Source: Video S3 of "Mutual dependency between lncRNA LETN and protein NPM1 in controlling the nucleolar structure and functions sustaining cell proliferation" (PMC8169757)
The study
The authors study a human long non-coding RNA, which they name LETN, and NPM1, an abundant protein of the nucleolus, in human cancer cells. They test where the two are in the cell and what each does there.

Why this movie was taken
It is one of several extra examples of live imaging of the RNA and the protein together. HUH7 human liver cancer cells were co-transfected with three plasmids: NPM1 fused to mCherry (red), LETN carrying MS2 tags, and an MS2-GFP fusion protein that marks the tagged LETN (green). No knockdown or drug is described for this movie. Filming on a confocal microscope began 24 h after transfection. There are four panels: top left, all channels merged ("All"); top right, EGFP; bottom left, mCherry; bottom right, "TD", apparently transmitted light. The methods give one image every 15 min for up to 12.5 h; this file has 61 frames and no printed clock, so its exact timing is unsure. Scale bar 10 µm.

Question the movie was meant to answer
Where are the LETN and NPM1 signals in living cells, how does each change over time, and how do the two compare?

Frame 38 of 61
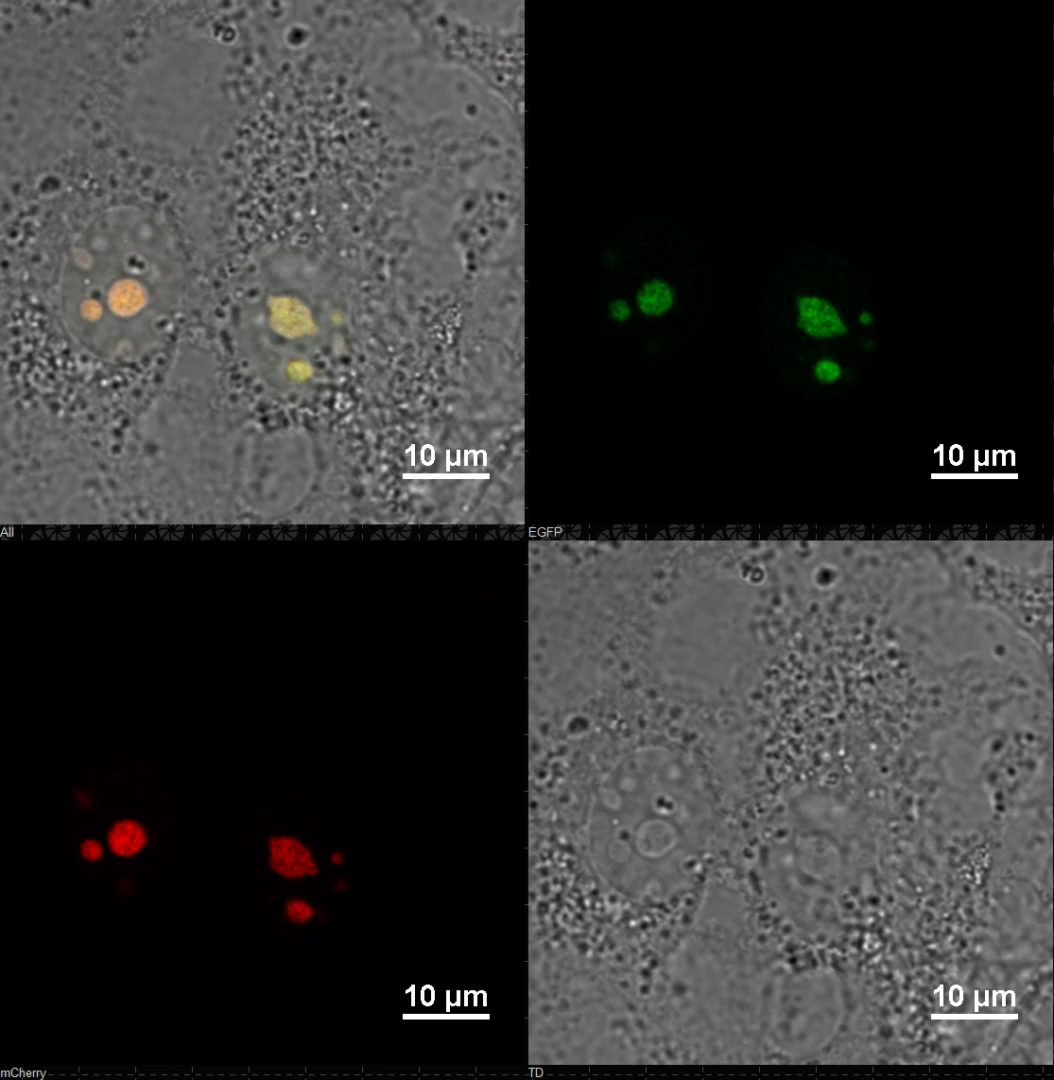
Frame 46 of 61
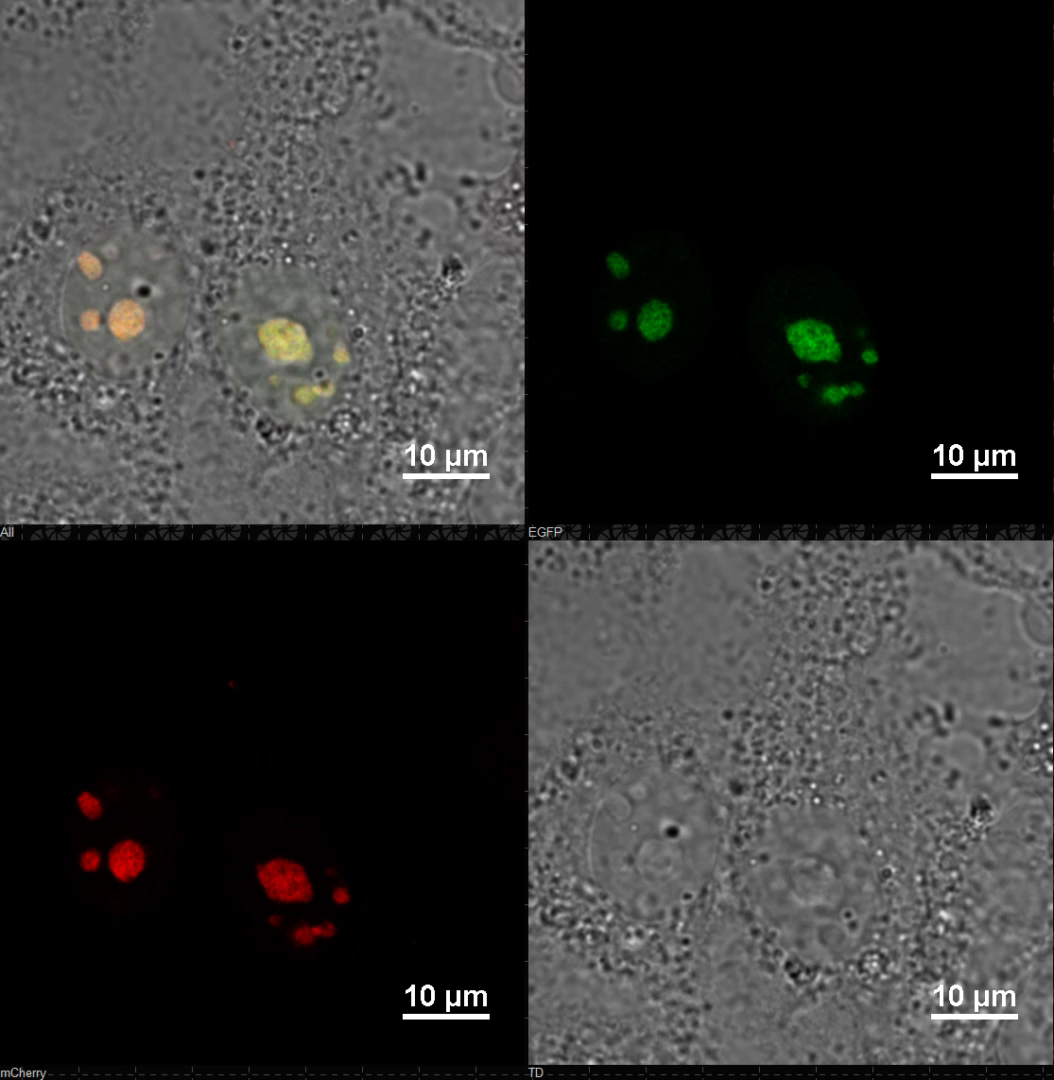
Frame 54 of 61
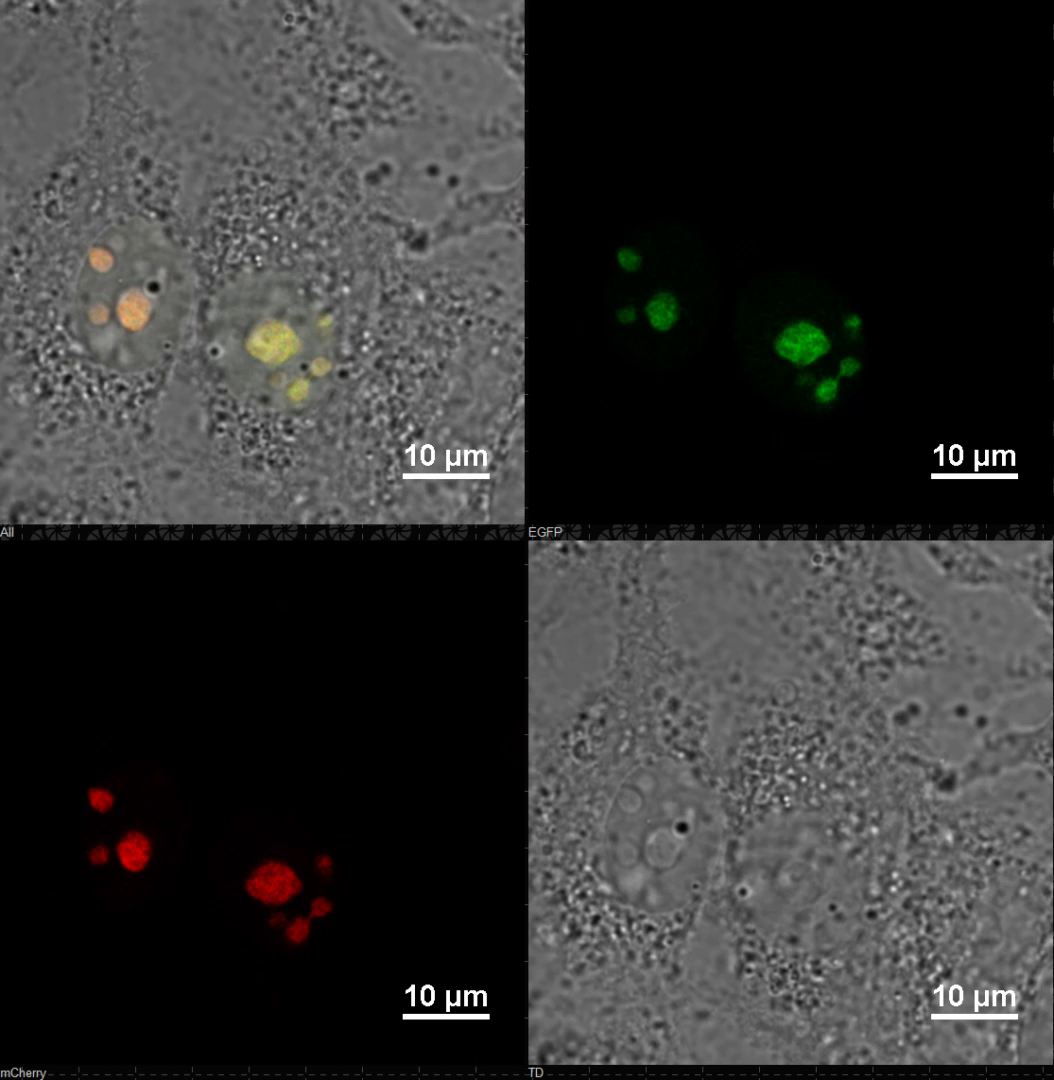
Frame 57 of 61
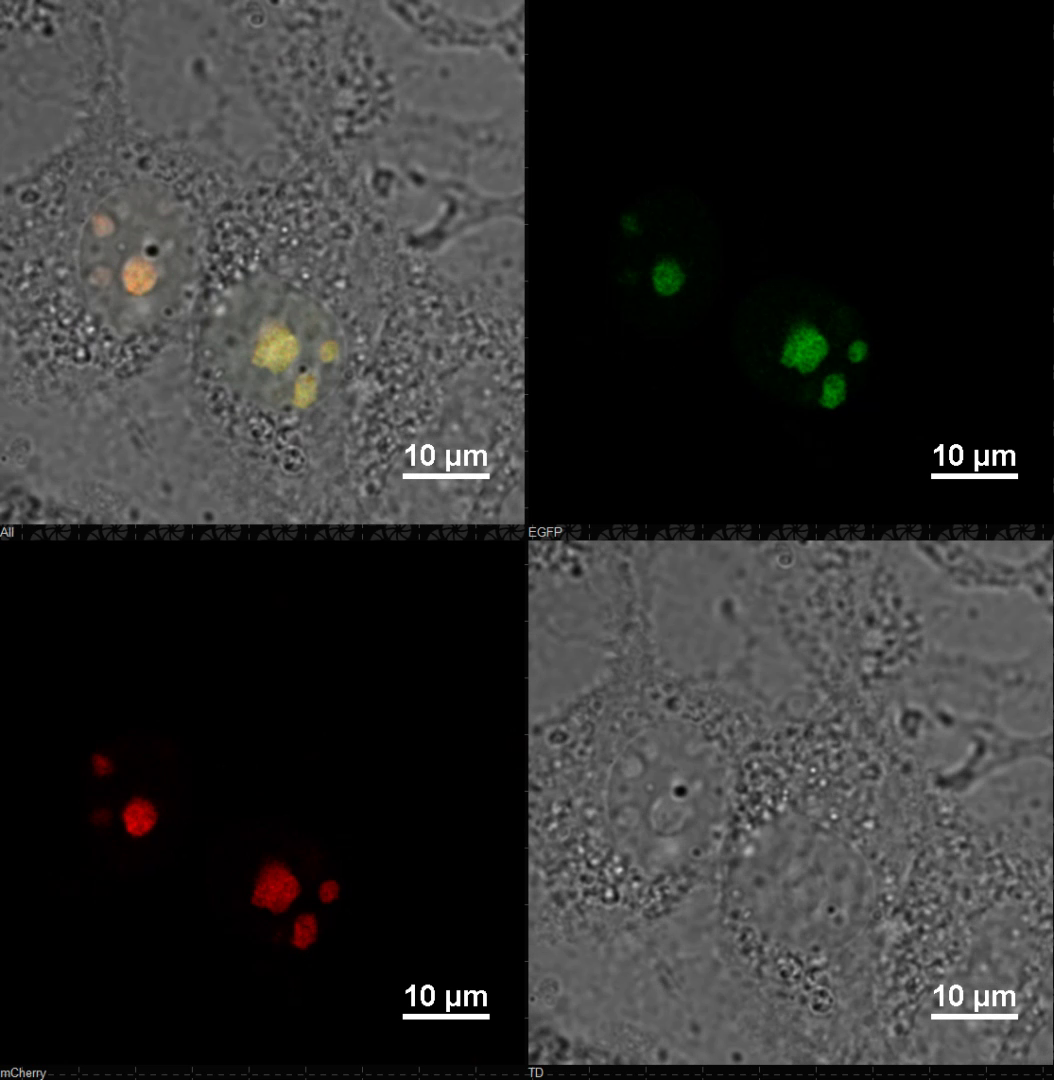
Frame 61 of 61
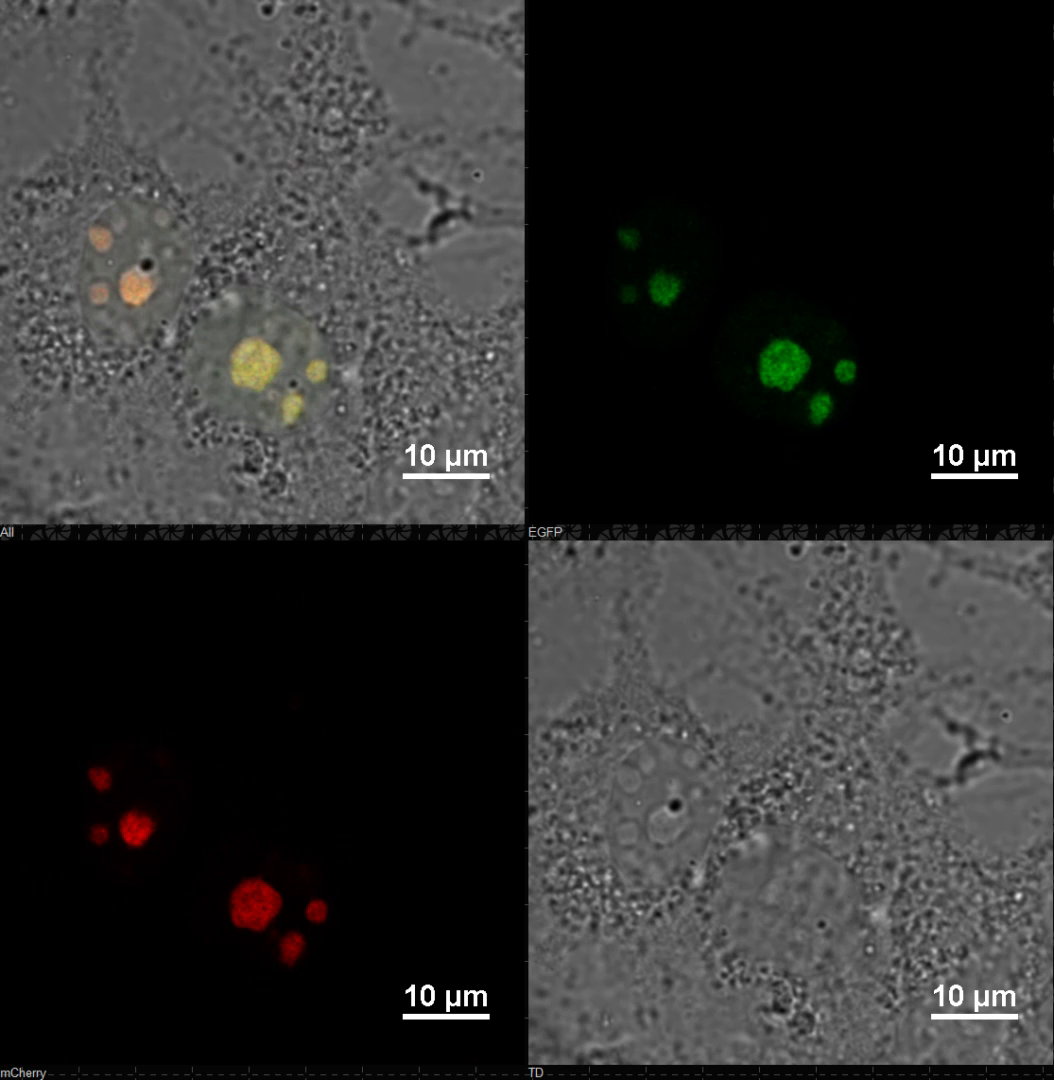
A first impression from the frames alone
A nucleolus is drawn into a dumbbell, thins to a strand and apparently divides in interphase. Frames show a two-lobed body from frame 42. Its neck thins to a faint strand by frames 54-55, and a clear gap is present at 57-61 with both LETN and NPM1 in each piece. Surface tension in a liquid-like body should pull joined lobes together. Inference: chromatin attached to each lobe, or ribosomal DNA from different chromosomes, pulls them apart as the nucleus turns and deforms. Nucleolar fusion is familiar from other work, whereas fission in an undisturbed interphase nucleus is much less often followed live. The outer lobe went in and out of focus beforehand, so two abutting bodies or a link left out of plane remain possible.

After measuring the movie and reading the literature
Two-lobed nucleolus thins to thread, lobes part
In one living liver cancer cell with an intact nucleus, the neck between two lobes of a nucleolus narrows to a faint thread and then disappears in the imaged plane, leaving the lobes about 5 µm apart, each still carrying both the RNA and the protein.

First the limits: this is 1 event in 1 nucleus, in one focal plane. The tests that would decide whether one nucleolus truly divided (z-stack, bleaching of one lobe, a DNA marker, disturbing chromatin or actin) cannot be run on this file.

The image sequence itself is as the first reader described. From frame 42 the lowest nucleolus of the right-hand nucleus is a dumbbell in both LETN and NPM1. Its neck is first nearly as bright as the dimmer lobe (0.86-1.00, frames 42-47), falls to about half at 51-54, to 0.26 (LETN) and 0.19 (NPM1) at 55, 0.16 and 0.09 at 56, and is lost at 57-61. Lobe spacing rises from about 3 to 5.1-5.4 µm. The last strand is seen in both channels, and both lobes stay bright for the five frames with a gap. Some of the weakening at 51-53 may be focus, since the outer lobe dims then, and a very faint or bowed link after 57 is not excluded.

Two large nucleoli in the same nucleus give a comparison: side by side, then merging at 14-15 and rounding up. While only touching they gave values of 0.33-0.75, overlapping the later neck. Brightness alone therefore cannot prove that the lobes were joined; the drawn-out thread at 4.5-4.8 µm spacing favours it, against the dark seam of the touching pair.

The nuclear pattern turns during the event. Over 42-56 the outer lobe advances 46 degrees, the separate right-hand nucleolus 51 and the main lobe 31. The widening angle between the lobes is largely their spacing restated. The independent evidence is that the outer lobe stays 34-46 degrees from its right-hand neighbour, and that over 44-53 three bodies advance 14-17 degrees while the main lobe advances 5. Tracks are noisy, the neighbour fades late, and spacing does not grow after the break. Uneven motion is seen in projection; that it broke the neck, and that chromatin or ribosomal DNA was the tether, is untested.

The outer lobe was out of focus at 35-41, so it may always have been an incompletely merged neighbour. "Separation of two joined lobes" is safer than "division of a nucleolus".

By eye, 0 of 4 other movies shows a clear repeat, though S4 and S5 contain notched or cleft nucleoli. The source paper does not report this in the text passages, Fig. 2e, Fig. S13b or video legend examined. The nearest paper opened films merging, not separation. A clean single example, worth a z-stack with labelled ribosomal DNA, not a finding on its own.

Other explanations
1) Two touching or barely fused bodies that drifted apart (about 23%). FOR: the large pair in this nucleus, merely apposed at 9-13, already gives saddles of 0.33-0.75, overlapping the 0.46-0.65 seen in the neck at 51-54; the body earlier has unequal halves, one ring-like. AGAINST: that pair shows a dark seam between larger spheres at 3.6-3.9 µm, whereas here an elongated thread is seen in both channels with lobes 4.5-4.8 µm apart. Saddle values alone do not separate these cases; the shape of the link does.
2) Link persists out of plane or too dim to see (about 12%). FOR: single plane, compressed video, small residual signal, nucleus may roll. AGAINST: both lobes bright for the last five frames, so a straight link should be in focus; a bowed or very thin one is not excluded.
3) A tilted pair coming into plane: a contributor that may explain the outer lobe's appearance at 41-42 and some of the rise in spacing; it does not explain loss of the neck.
4) Splitting before mitosis or cell death (under 5%): nuclear outline and NPM1 intact through 61; the movie ends too early to exclude late G2.
5) Bleaching, threshold or display artefact (under 3%): lobes stay bright while the link vanishes.

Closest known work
NEAREST OPENED: PMC6879204 (Caragine 2019, keyword passages): live NPM-labelled human nucleoli with a chromatin label, drop-like behaviour and correlated motion before merging. Same: live NPM label, motion of nucleolar pairs. Differs: concerns merging; the passages returned describe no separation. Left as new: one filmed case of a neck thinning and two lobes parting.
PMC8981897 (opened at keywords): adhesion, actin and chromatin mechanics alter nucleolar merging; no filmed separation in the passages read.
PMC9385865 (opened at keywords): time-lapse of HeLa nucleoli with varied shapes and drug-induced compaction; no separation in the passages read.
PMC5705821 (opened at keywords): disrupted nucleoli after lamin B2 loss; no filmed separation in the passages read.
NOT OPENED: PMC8613291 (abstract), simulations in which chromatin slows merging; PMC13726607 (abstract), proposes that multi-chromosome nucleoli arise through surrounding chromatin rather than fusion as such, a lead for why lobes could part; PMC12678568 (abstract), fragmented nucleoli in senescent cells.

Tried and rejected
Automatic peak tracking jumped between bodies (misses up to 23 px); its numbers were discarded for hand-seeded positions. Rotation from the outline alone was not trusted, because the outline nears a circle; checked against nucleolar positions. The angle of the large nucleolus is unusable once it rounds, from frame 54. Fading of the outer lobe as the cause of the gap: rejected for 55-61, not for the dim frames 51-53. The S5 cleft was not counted as a repeat: post-mitotic, pieces do not move apart, focus changing. The neck measurement does detect a link that can be seen (42-50) and a merging pair (14-15), but does not by itself tell touching from joined bodies. The left-hand nucleus of this movie was not measured for the same event.

